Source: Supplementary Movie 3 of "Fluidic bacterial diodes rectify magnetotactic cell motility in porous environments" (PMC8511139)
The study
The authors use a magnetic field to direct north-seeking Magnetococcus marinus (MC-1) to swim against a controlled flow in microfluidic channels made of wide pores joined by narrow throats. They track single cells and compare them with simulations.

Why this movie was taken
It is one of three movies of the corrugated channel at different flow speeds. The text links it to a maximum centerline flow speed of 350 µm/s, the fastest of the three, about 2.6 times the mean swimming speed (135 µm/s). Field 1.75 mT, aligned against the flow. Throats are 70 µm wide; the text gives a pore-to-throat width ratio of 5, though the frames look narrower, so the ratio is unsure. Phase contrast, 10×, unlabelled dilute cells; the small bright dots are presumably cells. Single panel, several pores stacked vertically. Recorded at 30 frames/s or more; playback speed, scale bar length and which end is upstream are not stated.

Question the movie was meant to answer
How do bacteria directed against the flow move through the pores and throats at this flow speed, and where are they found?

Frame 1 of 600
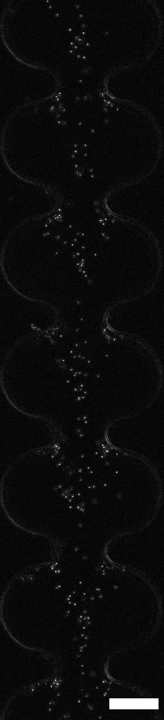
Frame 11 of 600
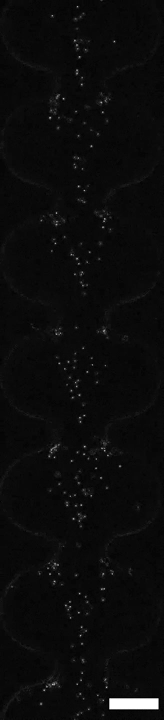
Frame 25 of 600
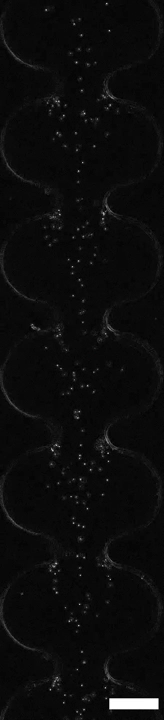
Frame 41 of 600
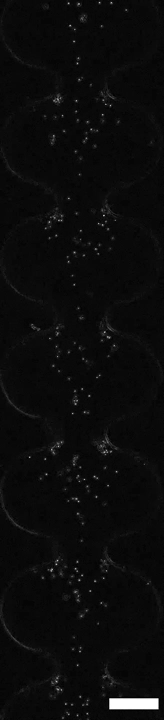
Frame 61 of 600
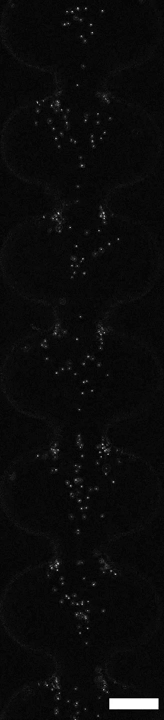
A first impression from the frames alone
Clusters keep their size while the axial stream falls to less than half. Seen: the paired clusters are about as full at the end as at the start, although the midline carries far fewer cells and the clusters visibly exchange members. Inference: cluster occupancy is decoupled from supply over this time, either because recycling gives long residence or because the wall site has a limited capacity and overflow is peeled off by the jet. Long retention and saturation predict different responses and are not separated here. The falling stream also means the system is not in steady state, so the clusters may preserve an earlier loading condition.

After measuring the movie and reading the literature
Trapped bacteria persist while passing stream thins
In one recording, bacteria circling behind narrow throats stayed about equally numerous while the stream passing between them fell by more than half, most likely because circling cells leave far more slowly than stream cells pass.

The observation holds in one movie. Over 600 frames at the fastest flow, cells on the midline fell from about 95 to 39 per frame, while the twelve clusters behind the throats together stayed at 79-80 at the same detection setting. Stricter thresholds and summed brightness agree. Crowding compresses counts, but a halving would have shown. Two limits apply: single clusters wander, and only the inner 15 pixels are flat. The wider loops fall to 0.53-0.58, much as the stream does. The cells circulate and are not stuck.

The decisive tests, cutting the supply or marking cells, cannot be run here, so the cause is inferred. Tracking favours slow turnover. Core cells escaped downstream 7 times in 35,429 core-frames, whereas a stream cell crosses most of a pore in about 65 frames. That escape count is too low, because tracks break: 27 captures were seen against 7 escapes, yet the clusters did not grow. Balancing the two gives residence of about 600-2,300 frames; a short-step Markov chain keeps 65-73% of core cells in the pore after 600 frames, while a longer step keeps only 17-47%. I take roughly 600-5,000 frames. A reservoir fed in proportion to the stream would lose 4-28% for residence of 5,000 to 500 frames; the observed change is +3.5% (-3 to +11%). At the short end, retention alone is not enough, and captures must have held up while the stream thinned. Those seen did: 10 early and 17 late, or 6 and 6 at a stricter setting.

Steady capture has two readings. A full site that refills from whatever passes would show it, so limited capacity is not excluded, although escape was no higher when supply was high. Alternatively, only some stream cells can be captured. The 19 captured cells crossed the throat more slowly downstream than the 132 that passed, as stronger swimmers would, and speeds repeat between pores. Against this, stream speeds did not change over time, and depth in the channel could explain the repeat.

Movie 2 has steady clusters and no tracked escapes; Movie 1 has no clusters. Neither repeats the contrast.

The source paper already describes vortical trapping, long residence and catch-and-release at this flow, and its density map shows lobes beside a stream. It does not plot the two over time, and its escape rate pools both. The finding is a consequence of a published mechanism, with a modest addition: pooled escape may depend on how many cells are streaming past.

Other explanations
1. Limited capacity with overflow (about 15%). For: captures did not fall as the stream halved (10 early, 17 late; 6 and 6 at the stricter threshold); capture per entry rose (4% to 12.6%, p = 0.003; stricter p = 0.21); cluster counts are less variable than Poisson (Fano 0.3-0.5), though slow turnover and crowding also give that. Against: escape should be higher when supply is high; core escapes were 3 early and 4 late (too few to show equality) and Markov survival 0.66 and 0.62; some clusters rise while others fall; the suspension is dilute by the paper.
2. Speed sorting: stream cells are mostly slower swimmers that pass, and a small faster class supplies the clusters (about 15% as the main cause; may also act within the best explanation). For: captured cells crossed the throat more slowly downstream, median 2.5 against 2.86 px/frame (19 captured, 132 through, p = 8e-5; stricter 7 and 96, p = 0.004), and throat speed repeats in the next pore (rho 0.34, n = 120; 0.31, n = 91). Against: stream throat speed and passage time did not change with time, so no enrichment for faster cells was seen; depth in the channel could give the same repeatability, and speeds are coarse.
3. Attached cells (about 3%): against, orbiting tracks and rapid pixel turnover.
4. Counting saturation (about 2%): against, superposition control and flat summed intensity.

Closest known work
Nearest: PMC8511139 (source, opened): same cells, channels, trapping, catch-and-release and long retention. Left as new: the time course of clusters against a falling stream in one movie, the flat-inner/falling-outer boundary, and tentative throat-speed sorting of captured cells.
PMC9728977 (opened, passages): swimming bacteria in time-periodic vortex flows; a trapped subset stays near vortex centres and the trapped fraction is measured against swimming speed. Differs: no directed taxis, throats or falling supply; there faster swimmers travel more widely, here the apparently faster are captured.
PMC9250523 (abstract only): vortices in dead-end pores control anomalous dispersion; a mobile stream beside slow vortices, not magnetically directed swimmers.
PMC12045620 (abstract only): magnetotactic cells in sediment-like channels; throughput against field, no trapping time course in the abstract.

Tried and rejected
Cluster size following axial density after a delay: detrended lag correlations from -60 to +180 frames average between -0.10 and 0.11, over one movie only. Stream becoming richer in fast swimmers: throat speed stays at 2.86 px/frame in all thirds and passage time does not trend. Capture probability rising at low supply: p = 0.003 at one threshold, 0.21 at the stricter, so unresolved. Markov mean times above 1e9 are numerical artefacts of closed states; survival and finite values only were used. Early transition counts from short tracks (9 core-to-axis and 93 local exits in 24,264 core-frames) were replaced because local exits include normal orbiting.

